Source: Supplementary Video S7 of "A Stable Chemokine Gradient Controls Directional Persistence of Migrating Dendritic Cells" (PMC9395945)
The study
The authors place mature (LPS-stimulated) mouse bone marrow-derived dendritic cells on fibronectin in a flow-based microfluidic chamber, expose them to stable or changing fields of soluble chemoattractant, and film migration and actin by confocal microscopy.

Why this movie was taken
It shows cells exposed to repeated traveling waves of the chemokine CCL19 (bell-shaped profile, period tau = 6 min, as labelled). Cells are from Lifeact-EGFP mice; green reports F-actin. Red is 10 kDa dextran Alexa Fluor 647, a stand-in for CCL19 concentration, which is not itself labelled here. The gradient axis is horizontal; buffer flow is perpendicular to it. Single panel. The printed clock runs from 00:00 to 53:12 min; the caption says images every 2 s over 50 min, but the file appears to show fewer time points. No scale bar is visible.

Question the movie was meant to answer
How do the cells' actin, shape and position behave while CCL19 waves pass over them?

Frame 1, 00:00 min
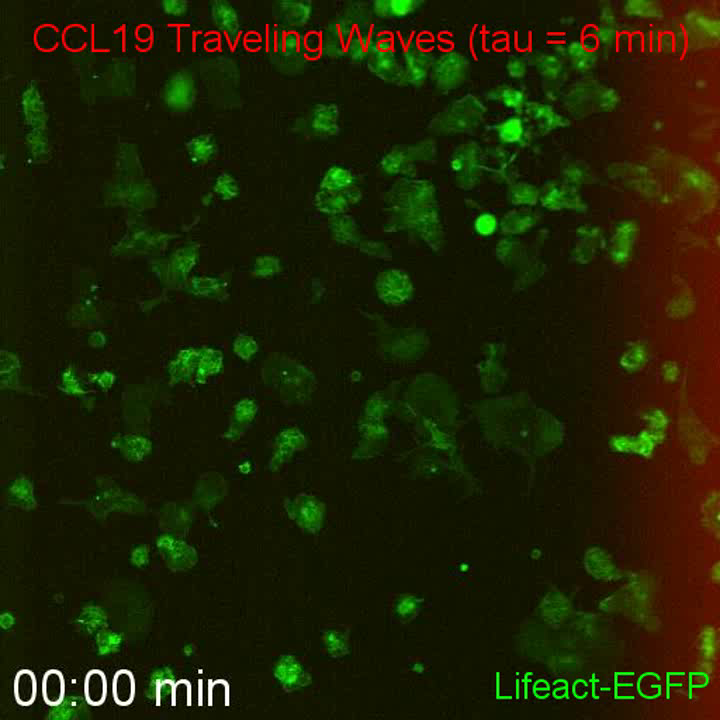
Mature dendritic cells carry antigen from tissue to lymph nodes, guided by CCL19 and CCL21. LPS maturation raises their receptor, CCR7, which signals through Gi proteins to drive branched-actin protrusion toward chemokine while myosin retracts the rear. CCL19 also desensitizes and internalizes CCR7 in other work, so responsiveness may depend on recent exposure. A travelling wave exploits this: as it passes, each cell meets a gradient pointing toward the oncoming peak while concentration rises, then a reversed gradient while it falls. A cell reading only spatial direction should turn back behind the peak; one that adapts or remembers might ignore that back slope and keep moving toward the wave source.

At present most cells sit in little or no chemokine, because the dextran stand-in is concentrated along one side of the field and fades within a short distance. Lifeact shows a mixed population: compact cells with ruffled, F-actin-rich surfaces, and broad, thinly spread cells with weak signal, some trailing thin processes. Their protrusions share no obvious orientation, even near the dextran edge, which suggests that the population has not aligned to the gradient. The smooth, uniformly bright round cell is probably poorly attached or dying. One frame cannot show who is migrating; this is the reference for position and shape.

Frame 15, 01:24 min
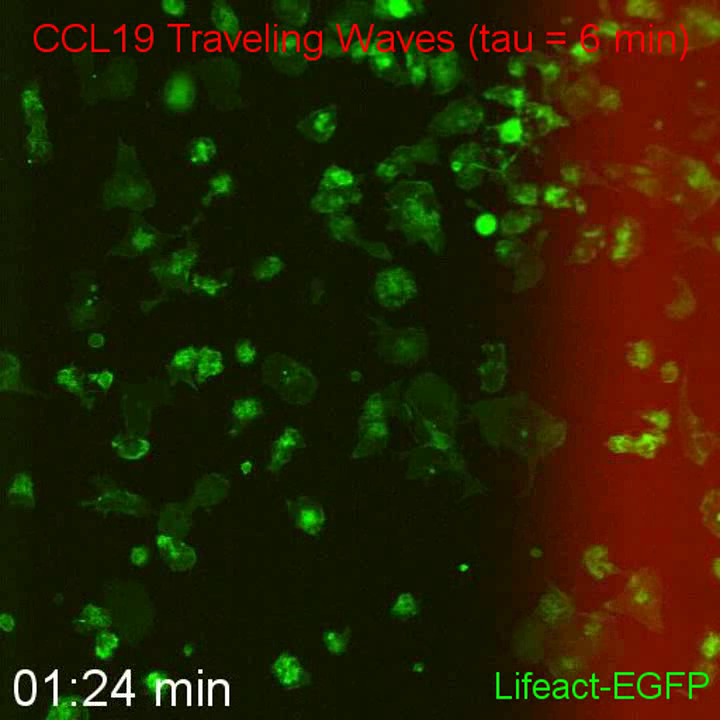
The first rise in chemokine is now reaching the dendritic cells nearest the source side. The dextran edge barely moves for about 40 s, then advances across several cell widths by 01:24. Cells inside it face rising concentration, while those at its edge also meet a gradient pointing back toward the source: the front slope of the wave.

The engulfed cells stay nearly in place. One rounded cell near the lower edge of the dextran field becomes indented as its F-actin rearranges, and the bright elongated pair changes outline only slightly, while the broad, thin cell at the front keeps its shape. Cells far beyond the dextran remodel just as much: one gathers F-actin into a curved rim, another spreads from compact to angular. This looks like ongoing actin turnover, so a CCL19 response cannot yet be claimed. CCR7 signalling can start within seconds, but polarizing and moving a cell body probably takes minutes. The yellower look of engulfed cells is dextran overlap, not extra F-actin.

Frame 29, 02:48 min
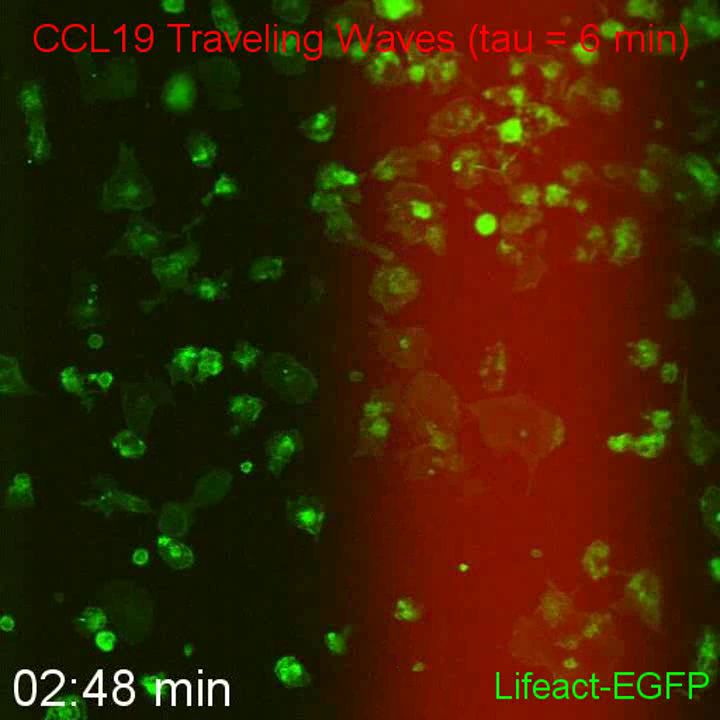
The first CCL19 pulse now has two sides, so dendritic cells at different positions receive opposite cues. Cells mid-field are meeting the rising front, whose gradient points toward the source. Those nearest the source have been in falling chemokine since about 02:18, with the gradient now pointing away from it, after the departing peak.

No cell has clearly turned to chase the pulse, but several mid-field cells reorganize F-actin just as the front reaches them. A large ruffled cell gathers diffuse F-actin into an intense central focus between about 02:06 and 02:30, as its dextran begins to rise. A smooth, weakly labelled cell nearby gains a central spot, and a small rectangular cell gains internal patches, within the same minute or so. This timing fits CCR7-triggered actin assembly better than random turnover. It is not yet proof, because some cells still outside the dextran also remodel: one formed a bright focus by 01:24, and the curved-rim cell becomes compact. The elongated bright pair stays in place as dextran falls around it, and the broad thin cell keeps the source-facing F-actin edge it had before being engulfed. This back slope is too recent to test memory.

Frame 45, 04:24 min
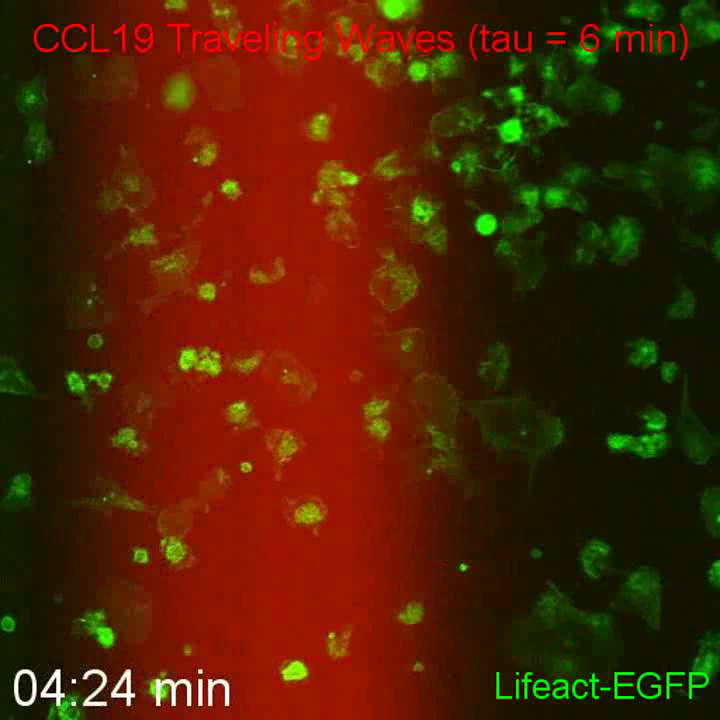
The pulse is sweeping past far faster than dendritic cells can crawl, at about four cell widths per minute, so each one gets about two minutes of dextran-marked chemokine and then a reversed gradient. No cell travels visibly with the peak; most stay within about one body length of where they were.

F-actin rearrangement follows the pulse. The large ruffled mid-field cell has held its bright central focus through the dextran peak and still has it as dextran falls, as does the smooth cell near it. Among newly engulfed cells, a stacked pair draws in its thin spread margin to become two compact bodies, another cell bends into a crescent, and a cell with a thin trailing process appears more compact. CCR7-driven actin and myosin reorganization is the probable cause, though not every cell conforms: one already had a central focus before the pulse and disperses it into a mottled body once inside. A focus by itself is therefore not proof of CCL19 signalling; its timing against the local dextran is what counts.

Behind the peak, the broad thin cell keeps its source-facing F-actin edge despite the reversed gradient, without advancing. Because that edge predates the wave, it shows stable polarity, not yet memory of CCL19.

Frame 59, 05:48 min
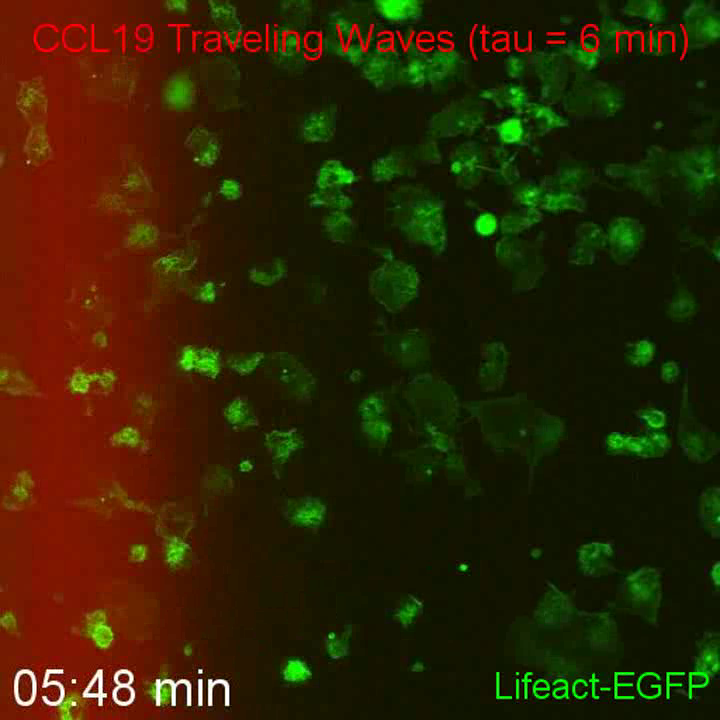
The first CCL19 pulse is now leaving the dendritic cells, and the F-actin it gathered disperses behind it. Its trailing side gives the mid-field cells a steep, reversed gradient for about a minute before they return to near-zero dextran. Only the cells farthest from the source are still inside it.

The large ruffled cell is the clearest case: its central focus, bright from about 02:30, weakens by 05:06 and is gone by 05:48, leaving a broad, diffuse F-actin pattern, and the smooth cell near it also loses most of its central spot. Focus formation with the front and loss behind it is what a reversible CCR7 response would produce, as receptor signalling decays and filaments turn over. The stacked pair loses its tight outlines and a rounded cell turns spiky, perhaps because myosin tension relaxes. Spontaneous turnover still adds scatter: a thin cell near the trailing edge becomes rounder, and a spindle-shaped cell grows a second lobe while still well inside the dextran.

No cell body clearly follows the pulse or advances toward the source. Lack of pursuit therefore cannot yet distinguish memory from simply too little time to polarize and move; repeated waves are needed.

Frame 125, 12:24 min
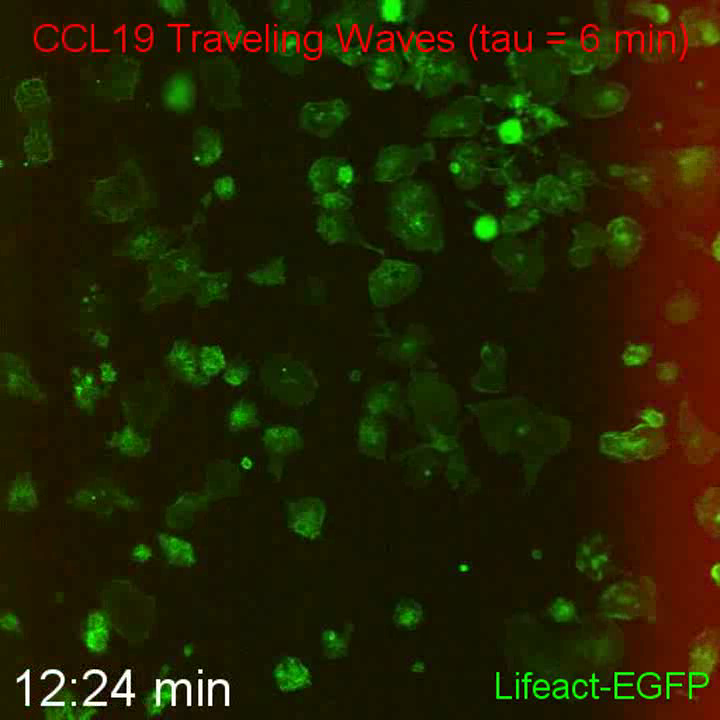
A complete second CCL19 pulse has crossed the dendritic cells, and the third is now reaching those nearest the source. The second pulse again raises central F-actin and lets it go: the large ruffled cell rebuilds an intense focus between about 08:54 and 11:00 and has largely dispersed it by now, and the smooth mid-field cell forms its spot again. Repetition in the same cells, at the same phase of the wave, makes a chemokine response likely.

A slower change lies on top of this. Cells spread, covering about a tenth more area over the second wave period than over the first, while most bodies remain within about one body length of their earlier places. The lobed cluster near the source opened into a broad outline during and after the second pulse and stayed spread once dextran had gone; mid-field and far-side cells also broadened. Rac/Arp2/3 branched-actin assembly and fibronectin adhesion could produce this, with CCR7 as one possible driver and continued settling of the cells as another. The shape response is mixed: near the source, one flat cell became compact and another broke its F-actin into scattered foci.

New edges share no obvious orientation; the lobed cluster's strongest actin rim even faces away from the source. The broad thin cell's source-side emphasis has faded, weakening my claim of stable polarity.

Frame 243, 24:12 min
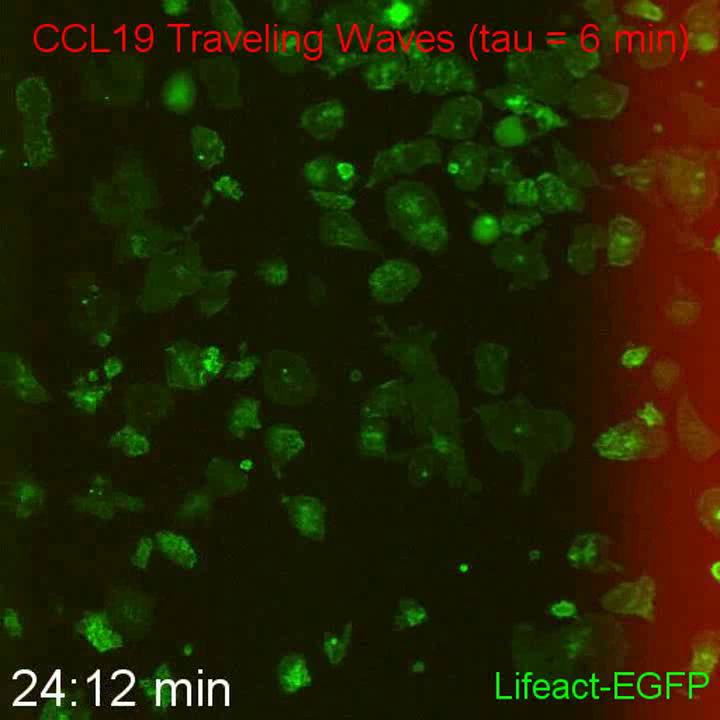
The dendritic cells have now experienced two more full CCL19 pulses without joining them: most remain near their earlier places as the fifth pulse enters, so repeated exposure has not produced coordinated travel. Instead, many cells reorganize F-actin as the local pulse passes. During the fourth pulse, cells near the source gather F-actin centrally first, around 19:06 to 19:48. Mid-field cells follow around 20:36, several with bright central patches or rings that loosen after the dextran leaves. Dextran overlap can brighten cells, but would not create these patterns, and smooth round cells that look dead show no such rhythm.

This is the same response as in the first two pulses. About a quarter to a third of the cells raised and then lost central F-actin contrast in each of the first three, and few did the reverse. CCR7 probably drives brief actin assembly through Cdc42 or Rac, though neither is measured; in other work on confined immune cells, a central F-actin pool depends on DOCK8, a Cdc42 activator (PMC13314484).

The cells do register direction slightly: on average the source-facing edge extends by roughly 3-5% of a cell width with each pulse, then falls back. The broad thin cell shows only a faint patch beside its central spot. Lasting shape changes remain mixed, with no persistent source-facing polarity.

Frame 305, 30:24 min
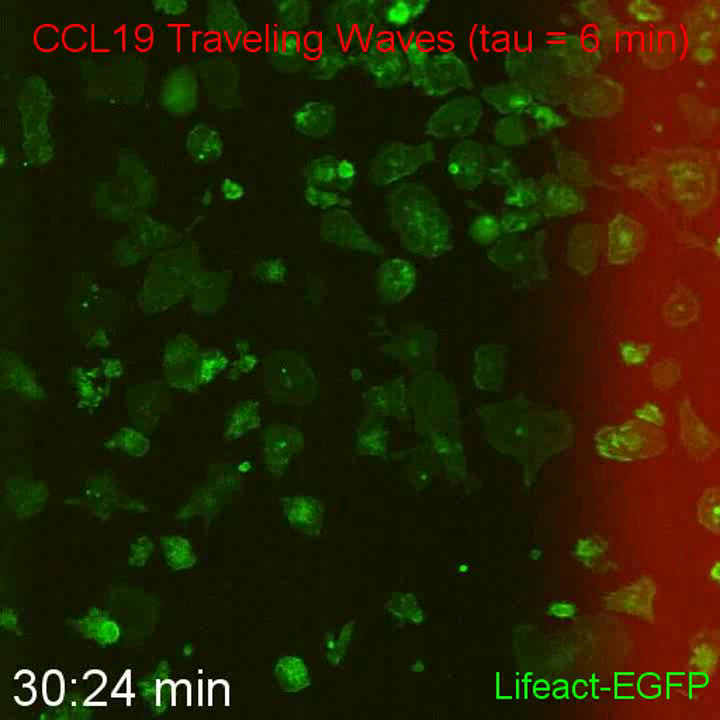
The dendritic cells can still respond to a fifth CCL19 pulse, so CCR7 signalling, if it drives this, has not been lastingly desensitized; about four minutes of low chemokine appear enough to restore it. Bright central F-actin again forms in sequence: near the source by 25:12, mid-field around 26:18 to 27:18, and on the far side by 28:18. It then disperses as dextran falls.

A flat rectangular cell shows what probably happens: its peripheral rim is faint while internal patches form at 26:18, and the rim is back by 29:24. Arp2/3-driven assembly may shift briefly from edge to centre. This does not stop protrusion, because across the population the source-facing edges still creep outward by a few percent of a cell width during the pulse, while the opposite edges barely move, and cell area peaks as the foci dissolve. The broad thin cell again gains a faint patch beside its persistent central spot at 26:18.

At nearly the same wave phase as before, most cells remain in place, with only scattered spreading or rounding. The edges fall back between waves, so each pulse resets actin without accumulating directed travel. A response to the fluid switch itself is not excluded here.

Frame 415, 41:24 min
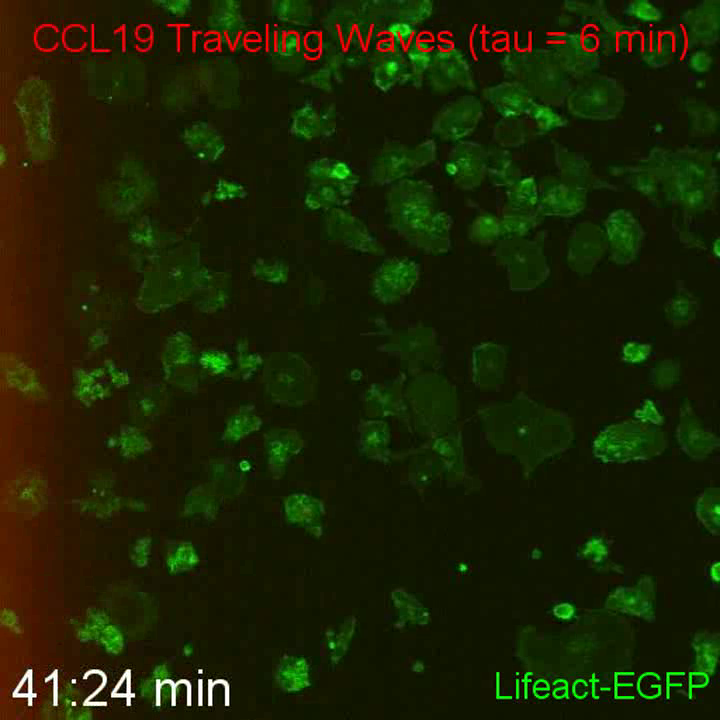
The dendritic cells still reorganize F-actin during the seventh CCL19 pulse and recover as it leaves, so repeated stimulation has not exhausted the response. The rectangular cell keeps its peripheral rim as dextran arrives, builds internal patches by 37:48–38:30, and regains the rim by 40:42. The broad thin cell adds a patch beside its central spot at 38:30–39:12, when its dextran is already falling, then returns to one spot by 40:00. This lag probably reflects the time actin needs to assemble and disassemble downstream of CCR7, rather than lasting memory.

The response follows local dextran in sequence, near the source first, which makes a simultaneous chamber-wide flow jolt less likely, although a local fluid effect remains possible. Most cells stay in place without shared orientation. Scattered changes continue: an elongated far-side cell becomes two-lobed, and a smooth round cell nearly loses its signal, probably through detachment or death. Reversible actin excitation still produces no coordinated migration.

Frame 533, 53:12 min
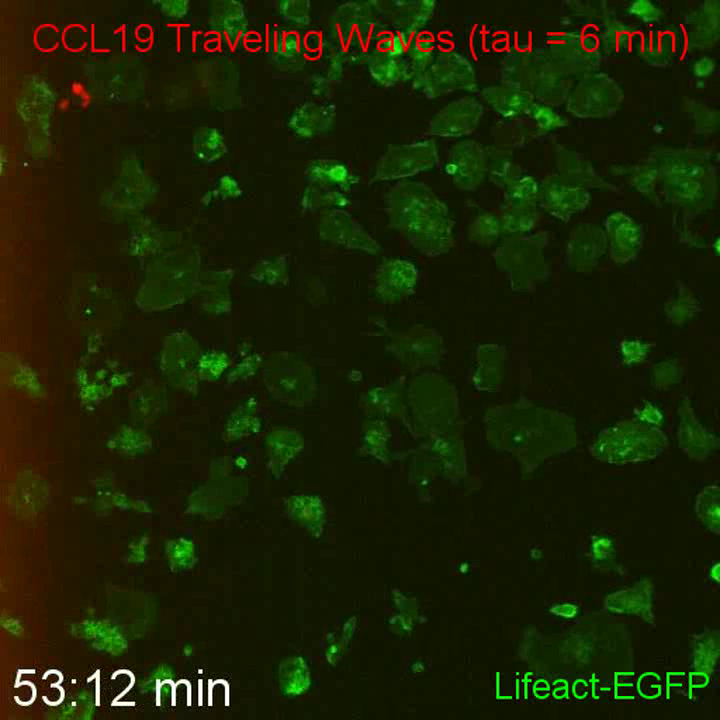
The dendritic cells still answer the ninth CCL19 pulse, and its timing separates the fast F-actin response from the slower business of moving. A thin oval mid-field cell gives the cleanest case: it has no central focus beforehand, forms one by 49:36 as dextran rises, keeps it through 51:48 after the dextran has gone, and loses it by 52:30. The broad thin cell's patch is also largest at 50:18–51:00, as its dextran falls. Such cells hold actin up to about a minute beyond the stimulus, while the population as a whole trails the dextran by only about half a minute. That delay probably reflects lingering Rac or Cdc42 activity downstream of CCR7 and the time filaments need to assemble and disassemble.

Foci still form later toward the far side and sit near cell centres, so the strongest actin response carries little directional information. The cells are not blind to direction, however: as in earlier pulses, cell outlines lean slightly toward the source, then relax back. This brief lean is far too small to become a step. The rectangular cell ends narrowed and another mid-field cell flattens, but most bodies stay put. Nine pulses thus yield repeated excitation without coordinated travel; absence of pursuit alone cannot demonstrate directional memory.

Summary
Mature dendritic cells are thought to read CCL19 through CCR7, whose Gi signalling can drive Rac/Cdc42 and Arp2/3 actin assembly; here only Lifeact and dextran are visible. Nine dextran-marked pulses cross the cells about every 6 min, each bathing a cell for roughly two minutes before the gradient reverses. Cells gather central F-actin and then disperse it in every pulse, including the first (a large ruffled cell forms a focus at 02:06–02:30 and loses it by 05:48). Between a quarter and nearly half of the cells raise and then lose central contrast in a given pulse (19 of 78 in the first, 35 of 78 in the eighth), and few do the opposite. The response moves across the field with the dextran, trails it by about half a minute, and does not fade, so about four minutes of low chemokine allow recovery. Cells also spread by about a fifth over the first 25 min, then plateau. Most cell bodies stayed within about a body length of their starting places.

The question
Largely answered. Actin: many cells reversibly gather central F-actin as each pulse passes, seen well at 02:06–05:48, 19:06–20:36, 25:12–28:18 and 49:36–52:30. Debris and dying round cells show no matching central foci, so dextran overlap does not explain it. Shape: area is lowest near wave arrival and rises by several percent as foci dissolve; a flat rectangular cell loses and regains its peripheral rim (26:18–29:24, 37:48–40:42). Position: cells that could be followed for at least 18 min had no mean displacement along the gradient, and there is neither pursuit nor coordinated travel toward the source. Companion recordings suggest why. In steadier or slowly reversed CCL19 fields, dendritic cells crawl up-gradient by a body length or more and turn back within about 20 min of a reversal, so the setup permits migration and 6-min waves probably reverse too fast for it. The movie cannot test directional memory further, and without a dextran-only control it cannot assign the response to CCL19 rather than fluid effects.

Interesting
1. Source-facing edges extend by about 3–5% of a cell width in every pulse, peaking around 1.5–2 min after arrival, while opposite edges move much less; outlines then fall back. Cells may therefore sense the front but lack time to step. In Dictyostelium waves, directional sensing is suppressed while concentration falls (PMC4272253); whether dendritic cells do the same is a guess. Moderate confidence, because the shift is tiny. Test: slower waves, reversed wave direction and CCR7-deficient cells.

2. Thinly spread cells keep one small actin spot through all nine pulses, and the broad thin cell adds a separate, transient patch. The stable spot could be centrosomal actin and the patch a chemokine-driven pool. The persistence is clear, the identity a guess. Test: a centrosome marker, and WASp, DOCK8 or Arp2/3 inhibition.

3. A uniformly bright round cell near the source side dims steeply from about 19 to 27 min while its outline does not shrink, which favours membrane leakage during death over detachment. A neighbouring round cell fades slowly from about 12 min, and a smooth far-side cell from about 28 min. Their different onsets follow no single pulse. Moderate confidence; this says nothing about CCL19 toxicity. Test: propidium iodide during waves and buffer-only flow.

